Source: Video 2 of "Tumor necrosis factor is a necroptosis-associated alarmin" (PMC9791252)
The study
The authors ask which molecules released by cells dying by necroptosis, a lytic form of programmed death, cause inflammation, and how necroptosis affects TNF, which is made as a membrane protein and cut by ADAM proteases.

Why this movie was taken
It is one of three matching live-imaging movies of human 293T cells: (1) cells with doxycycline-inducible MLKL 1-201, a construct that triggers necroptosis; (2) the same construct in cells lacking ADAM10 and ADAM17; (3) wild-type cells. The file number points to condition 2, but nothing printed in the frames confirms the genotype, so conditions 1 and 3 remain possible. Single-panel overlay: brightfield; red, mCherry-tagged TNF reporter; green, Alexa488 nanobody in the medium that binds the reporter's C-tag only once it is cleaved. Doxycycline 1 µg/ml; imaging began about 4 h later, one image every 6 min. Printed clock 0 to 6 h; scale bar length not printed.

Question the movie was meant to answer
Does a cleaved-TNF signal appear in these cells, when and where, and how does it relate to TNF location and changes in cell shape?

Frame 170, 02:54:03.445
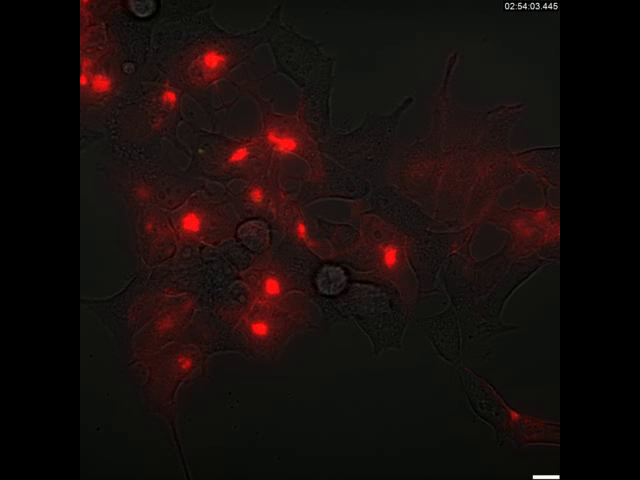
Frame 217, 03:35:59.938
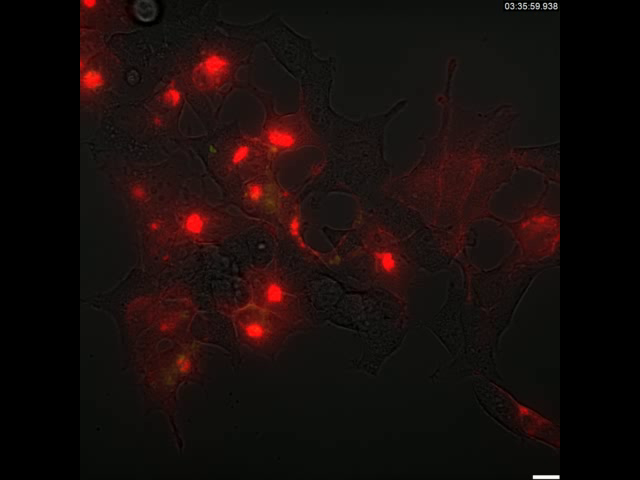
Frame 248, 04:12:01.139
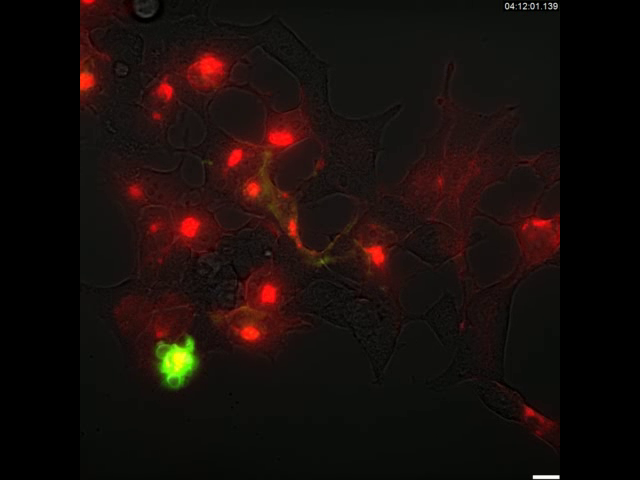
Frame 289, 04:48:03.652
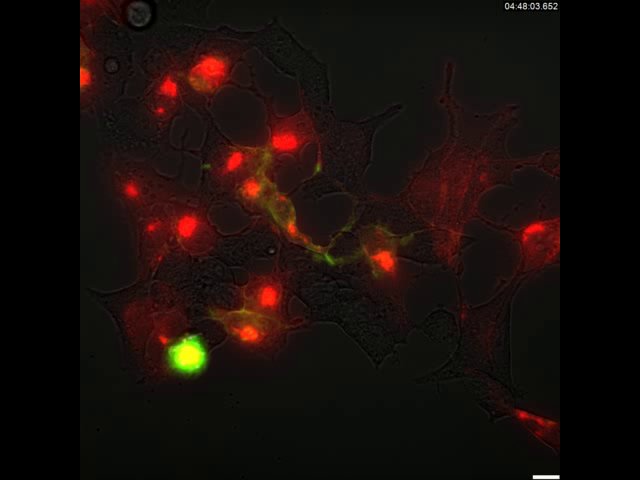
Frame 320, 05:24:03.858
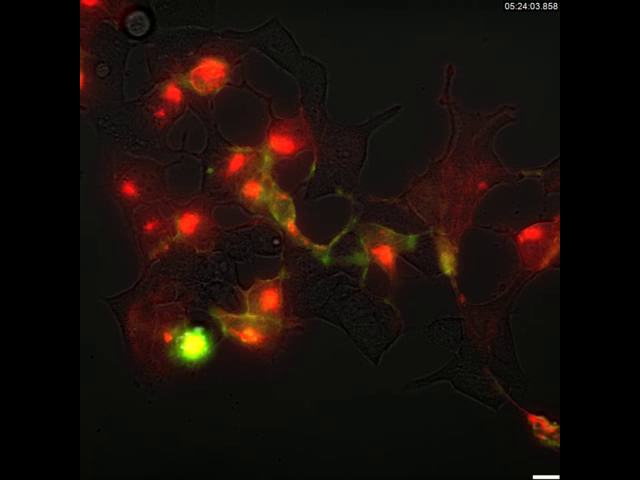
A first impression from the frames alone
Nanobody binding rises steeply over a whole spread cell before it contracts and blebs. Seen: signal is faint at 3:36, climbs from 3:42 and covers the spread body and a long process by 4:00; contraction and ring-shaped blebs follow by 4:06 to 4:12. Other positive cells gain signal slowly over hours. Compaction cannot explain the rise before rounding. Established: phosphatidylserine can be exposed before membrane rupture in necroptosis, and it can promote ADAM17 sheddase activity. Inference: a switch-like surface change, such as lipid scrambling, calcium entry or a burst of delivery to the surface, may precede the shape change. If ADAM10 and ADAM17 are absent, another protease or exposure of uncut TNF would be needed.

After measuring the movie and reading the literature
Cleaved-TNF signal floods one cell before it blebs
In one cell the signal for cut TNF rises about twelve-fold in roughly 20 minutes while the cell body is still spread, just before it shrinks and blebs; the paper reports such a switch for necroptosis, but this movie is probably its control without the death-inducing construct.

A reporter cell at the lower edge of the sheet acquires a cleaved-TNF signal abruptly, and the rise is real. Faint patches appear beside its Golgi-like TNF spot at about 3:24. By 4:00 green covers the spread body and a long process; by 4:06-4:12 the cell blebs and contracts. Integrated green climbs from 14,000 to 172,000 units between the 222 and 240 min stills while the red footprint barely changes and no pixel saturates; the footprint shrinks afterwards. Compaction did not make the signal.

The order is not general in this movie. Of three blebbing cells with green, only this one shows a steep rise first. The bottom-right cell gains its green in the same six-minute still as contraction and blebs; the upper-left cell brightens slowly and then blebs. Even in the target, a trailing process was shortening from about 3:30. A spindle cell rose fairly fast without rounding by the end.

The other movies give context. In Video_3, two of two measured cells turn green while spread, then round and collapse. In Video_1, none of three measured regions of blebbing or rounded reporter cells turns green. Dying alone is therefore not enough to bind nanobody.

This suggests permuted file numbers. Video_1 resembles the paper's ADAM10/17-null panel and Video_3 its WT MLKL1-201 panel, leaving the main movie as wild-type control, about 85% likely. I could not match the control panel itself. If right, this removes the puzzle of cleavage without ADAM10 and ADAM17.

The kinetics are the paper's own headline: signal gained within 30-40 minutes, 24 minutes before Annexin V and 53 before PI, with an example cell turning green before rounding. Those delays come from MLKL1-201 cells in other experiments and are only borrowed here. They argue against detectable phosphatidylserine exposure coming first, though the authors leave sub-threshold exposure open. Scrambling, calcium entry, burst delivery and nanobody entry are untested in this movie.

What the paper does not show is a steep riser among controls; it says control signal rose only gradually. The likely reading is one sporadic death, perhaps apoptotic, that activates ADAM proteases. Apoptosis-linked ADAM17 shedding is established for other substrates, including in HEK293T, so at most this is a new case of a known kind, resting on one cell. PI, Annexin V, a caspase inhibitor and a metalloprotease inhibitor in wild-type reporter cells would decide it.

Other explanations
1. Main movie is MLKL1-201 with ADAMs intact; ordinary necroptosis: about 12%. For: same signal-then-bleb sequence as Video_3. Against: Video_3 resembles that panel far better.
2. Main movie is ADAM10/17-null, with another protease or uncut TNF exposed: about 3%. Against: text and Fig. 5B-D show that genotype flat, while many cells here turn green. For: the reporter paper notes a slight ADAM10/17-independent signal.
3. Nanobody enters a leaking cell and binds internal stubs: about 15% as main cause. For: the ball is green-yellow throughout, widefield cannot separate surface from inside, and in the bottom-right cell the jump coincides with blebbing. Against: paper's PI lags C-tag by 53 min; process and bleb rims are outlined. Dark cells in Video_1 do not exclude entry, because they may hold no cut stub.
4. Compaction or focus alone: about 3% for the target; it may contribute in the two other blebbing cells.
5. Burst delivery of TNF to the surface with steady cleavage: about 10%. Red in the box rises about 15% from 222 to 246 min; this does not test surface delivery.

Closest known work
Nearest: PMC9791252 (source, opened): same reporter, same rise before rounding, ascribed to MLKL1-201 cells. Left as new: only the possible occurrence in one control cell.
PMC7939438 (opened, passages): the C-tag TNF reporter; wild-type HEK293T gain signal over 7 h, ADAM dependent; no single-cell link to death in the passages read.
PMC4866515 (opened, passages): phosphatidylserine exposure needed for ADAM17 shedding, including TNFR1 in apoptotic Jurkat cells; different substrate.
PMC10456294 (opened, passages): Xkr8 and ADAM17-dependent shedding of TGF-alpha and epiregulin in apoptotic HEK293T; different substrates, release assays.
PMC9881343 (opened, passages): MLKL activates ADAM shedding in necroptosis; tumour setting.
PMC4799595 (abstract in search only): apoptosis-induced CA IX shedding.

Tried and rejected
Compaction and saturation as cause of the target's early rise (rejected). Bleed-through of bright red (rejected: much redder cells in Video_1 stay at a 98th percentile of 5 or less). Repeated stills creating a false order (order across 6-min stills holds). A general rule that signal precedes contraction in this movie (rejected: 1 of 3). Matching Fig. 5A's control panel to the main movie by eye (no match). First box for the spindle cell missed it and was redrawn.

